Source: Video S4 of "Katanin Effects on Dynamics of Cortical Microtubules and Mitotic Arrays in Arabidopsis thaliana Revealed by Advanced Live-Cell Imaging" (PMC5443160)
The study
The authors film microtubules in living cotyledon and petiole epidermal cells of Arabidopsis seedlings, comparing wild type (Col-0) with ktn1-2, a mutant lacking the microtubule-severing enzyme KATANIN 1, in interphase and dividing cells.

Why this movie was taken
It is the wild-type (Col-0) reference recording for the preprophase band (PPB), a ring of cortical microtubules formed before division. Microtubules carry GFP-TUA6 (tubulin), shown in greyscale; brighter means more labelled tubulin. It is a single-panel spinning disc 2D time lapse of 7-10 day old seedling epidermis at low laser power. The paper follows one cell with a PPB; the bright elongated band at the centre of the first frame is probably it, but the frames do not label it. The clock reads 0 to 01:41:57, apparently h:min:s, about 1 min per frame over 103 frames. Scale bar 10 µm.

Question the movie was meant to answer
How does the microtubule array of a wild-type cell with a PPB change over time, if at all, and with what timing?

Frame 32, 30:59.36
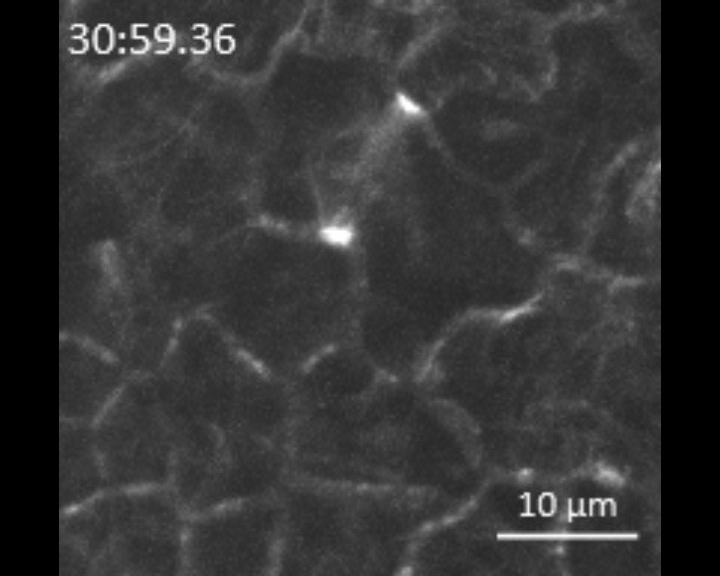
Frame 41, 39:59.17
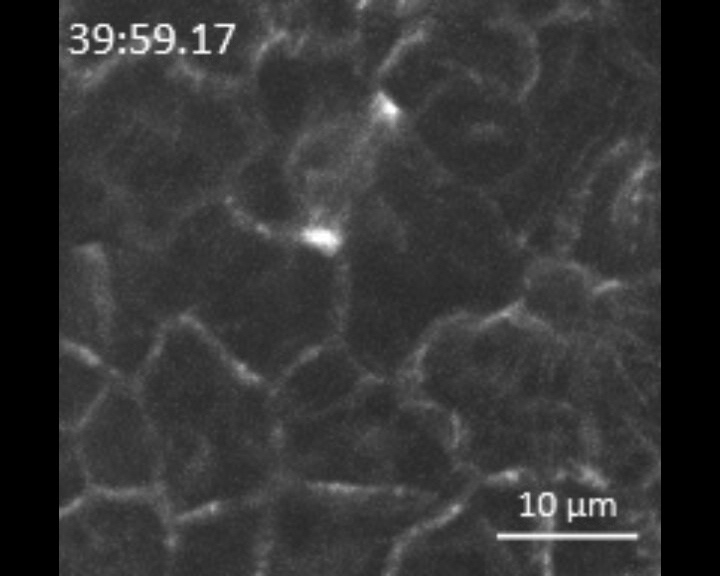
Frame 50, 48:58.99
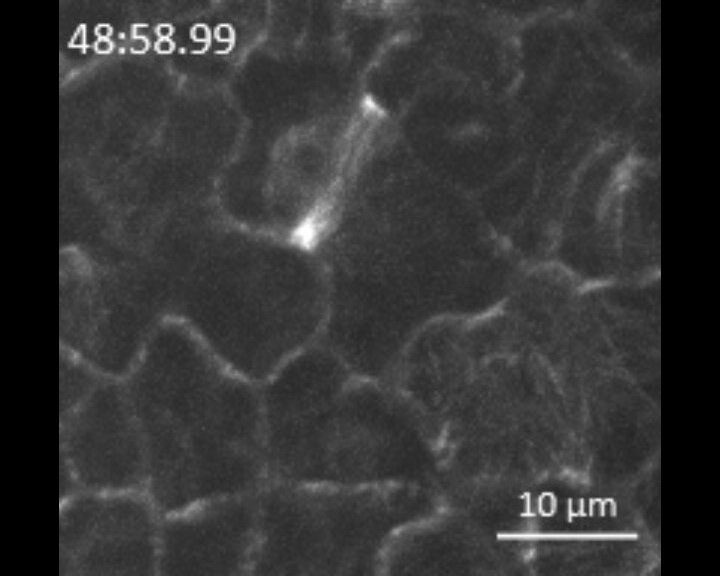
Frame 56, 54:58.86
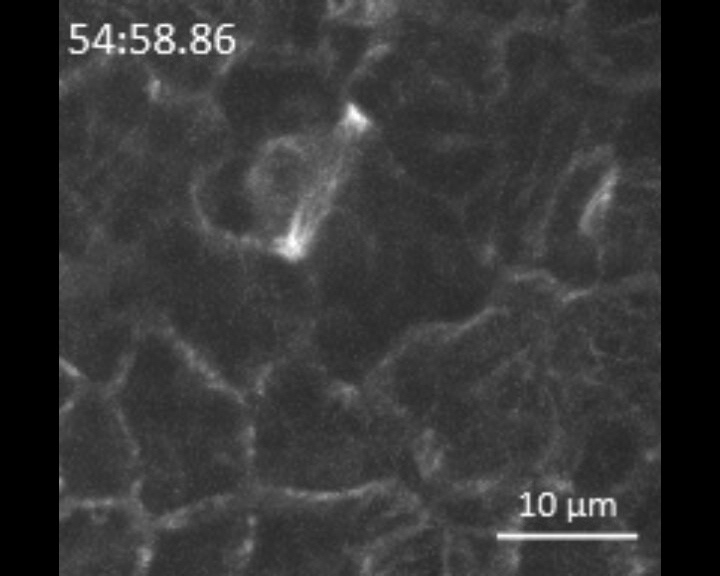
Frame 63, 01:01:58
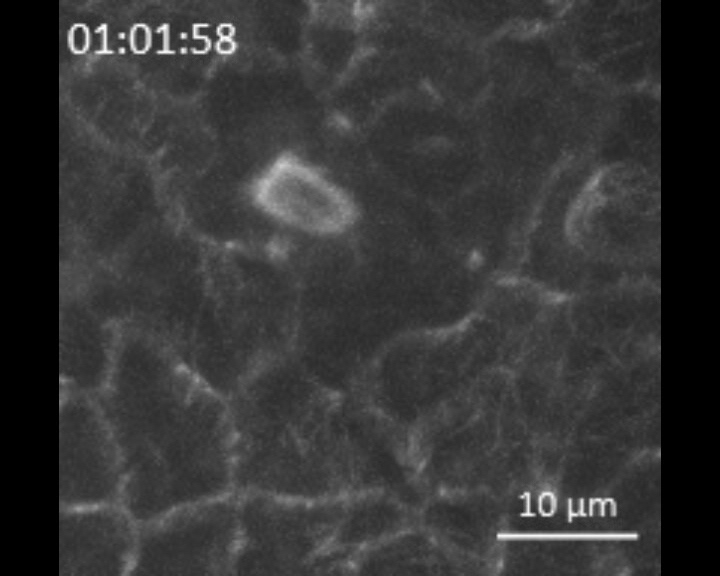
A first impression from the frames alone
Long PPB-end-to-PPB-end bundles are sharp in the same optical section as the hollow nuclear shell. Seen: at about 46–57 min straight parallel bundles join both PPB ends while, in the same frames, the shell shows a thin rim around a dim centre, as expected for a section through the middle of the nucleus. Established: a PPB is a cortical ring, so a section at nuclear mid-depth should cut it mainly as two side-wall patches, as at 18–44 min. Inference: the returning bundles may be an internal sheet running through cytoplasm beside the nucleus, linking opposite sides of the division site, not the ring's cortical face. The notes treat them as another face of the ring or rebundling and do not address this geometry. A shallow cell, a thick section, or a nucleus pressed against the cortex would also put both in one plane.

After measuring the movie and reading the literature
Division band beside nucleus is probably its face
In one plant cell about to divide, fibres joining the two ends of the pre-division microtubule ring come back into view beside the nucleus; the simplest reading is that the image plane again catches one face of the ordinary surface ring, but the depth of these fibres was never measured.

Before a plant cell divides, a ring of microtubules under the plasma membrane, the preprophase band (PPB), marks the division site. A section near the cell's top or bottom shows parallel fibres; one through the middle cuts two bright patches. The question is whether fibres seen beside a rimmed nucleus at 46-57 min are this ring or an internal sheet. The decisive test, their depth, cannot be run: the movie has one plane and no membrane marker.

The observation is real in this one cell. Mid-band signal is high in frames 1-17, drops at frame 19, stays low to frame 46 and rises to 64-70 at frames 49-53. Fibre contrast returns, and relative to band brightness equals that of the early face. The nuclear rim is a separate peak in the same frames, its far edge about 4 um to one side.

The sheet does not follow. The nucleus lies beside the PPB line, so both can share an optical volume without fibres crossing mid-cell. The late bundles match the early face in place, direction and sharpness. In the paper's single sections, both wild-type cells shown have continuous fibres at top and bottom and two patches flanking the nucleus in the middle (Fig 6c,d).

The same appearance is already printed. Fig 7a shows this cell at 48 and 54 min, and Fig 10a shows another wild-type cell with an end-to-end band beside a rimmed nucleus at 0-12 min. All three cells in the other late-PPB movies, two wild type and one mutant, show band and rim together, although some may be projections and none gives depth. Fading and return of the fibres was noticed only in the S4 cell.

Why the fibres return is inferred. Outer cortical arrays disappear after frame 1, and the band is lost within a minute, so focus probably changes. Yet my tests of a focus return are mixed. Two of six neighbour regions clearly go back to the shallow-frame pattern, two slightly, two do not. The nuclear section fills in from 0.37 to 0.48-0.57 as the band returns, but it follows time as well (0.67) as band (0.62) and shows no frame-to-frame coupling. Fine texture in the lower-right cell went the other way. Tissue tilt could reconcile these, as could partial re-bundling.

I put a cortical face seen through changing focus or tilt at about 75%, true re-bundling as main cause at about 13%, an internal sheet at about 6-7%, and nucleus-to-PPB bridges, already reported in PMC1087477, at about 5%. Little is left as new.

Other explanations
1. Internal cytoplasmic sheet (first reader), about 7%. For: sharp fibres with a rimmed nucleus in one frame; not excluded, since no depth data. Against: nucleus beside the plane; match to the early face; no fibres crossing in the mid-sections of 2 of 2 Col-0 cells in Fig 6, which are not proven to be at the same late stage.
2. Real late re-bundling of the cortical PPB at constant focus as the main cause of the return, about 13%. For: four of six neighbour regions show little or no return, and first-difference correlations with focus gauges are weak or null. Against: two left regions do return; no such recovery was noticed in the other three time-lapse cells viewed, though their band intensity was not measured.
3. Nucleus-to-PPB bridge microtubules as the full-length bundles, about 5%. Against: they run straight from end to end past the nucleus. Possible for short end-to-rim remnants at frames 58-60, seen also in S8 frame 25, S6 frame 6 and Fig 10a 12 min, which could equally be leftover PPB.

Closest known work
PMC5443160 (source, opened): nearest. Same appearance in Fig 7a (this cell) and Fig 10a (another Col-0 cell), with the complete ring in Fig 6. What is left: only the unremarked fading and return of the mid-band fibres in one cell, probably focus.
PMC1087477 (opened in passages): endoplasmic microtubules bridging nucleus and PPB at preprophase; they run nucleus-to-cortex, not side-to-side past the nucleus.
PMC4410512 (review, opened in passages): PPB is a cortical ring persisting through prophase while the spindle begins at the nuclear envelope; no internal sheet in the passages read.
PMC13539979 (opened in passages): perinuclear prophase arrays in cells without a PPB; loosely related.
PMC5997327 (abstract opening only): endoplasmic microtubules tethered to cortex after cytokinesis; different stage.

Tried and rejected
Neighbour regions as depth gauges: two of six support a focus return clearly, two slightly, two not; first differences weak. Nuclear hollowness as a depth gauge: fills in with the band but equally with time, null on first differences; mirror-side leakage correction gave negative values at frames 35-45 because the far side is not empty, so it was not used. Lower-right fine texture fell as the band rose (rho -0.50), so my visual impression of fibres returning there was dropped. S8 profiles show band and rim as separate peaks at frame 21 (x 199 and 220) that merge by frame 25, but possible projection prevents a depth test. Video S1 is a ktn1-2 early PPB rendering, not this stage. Seven searches found no paper on a side-to-side internal sheet.

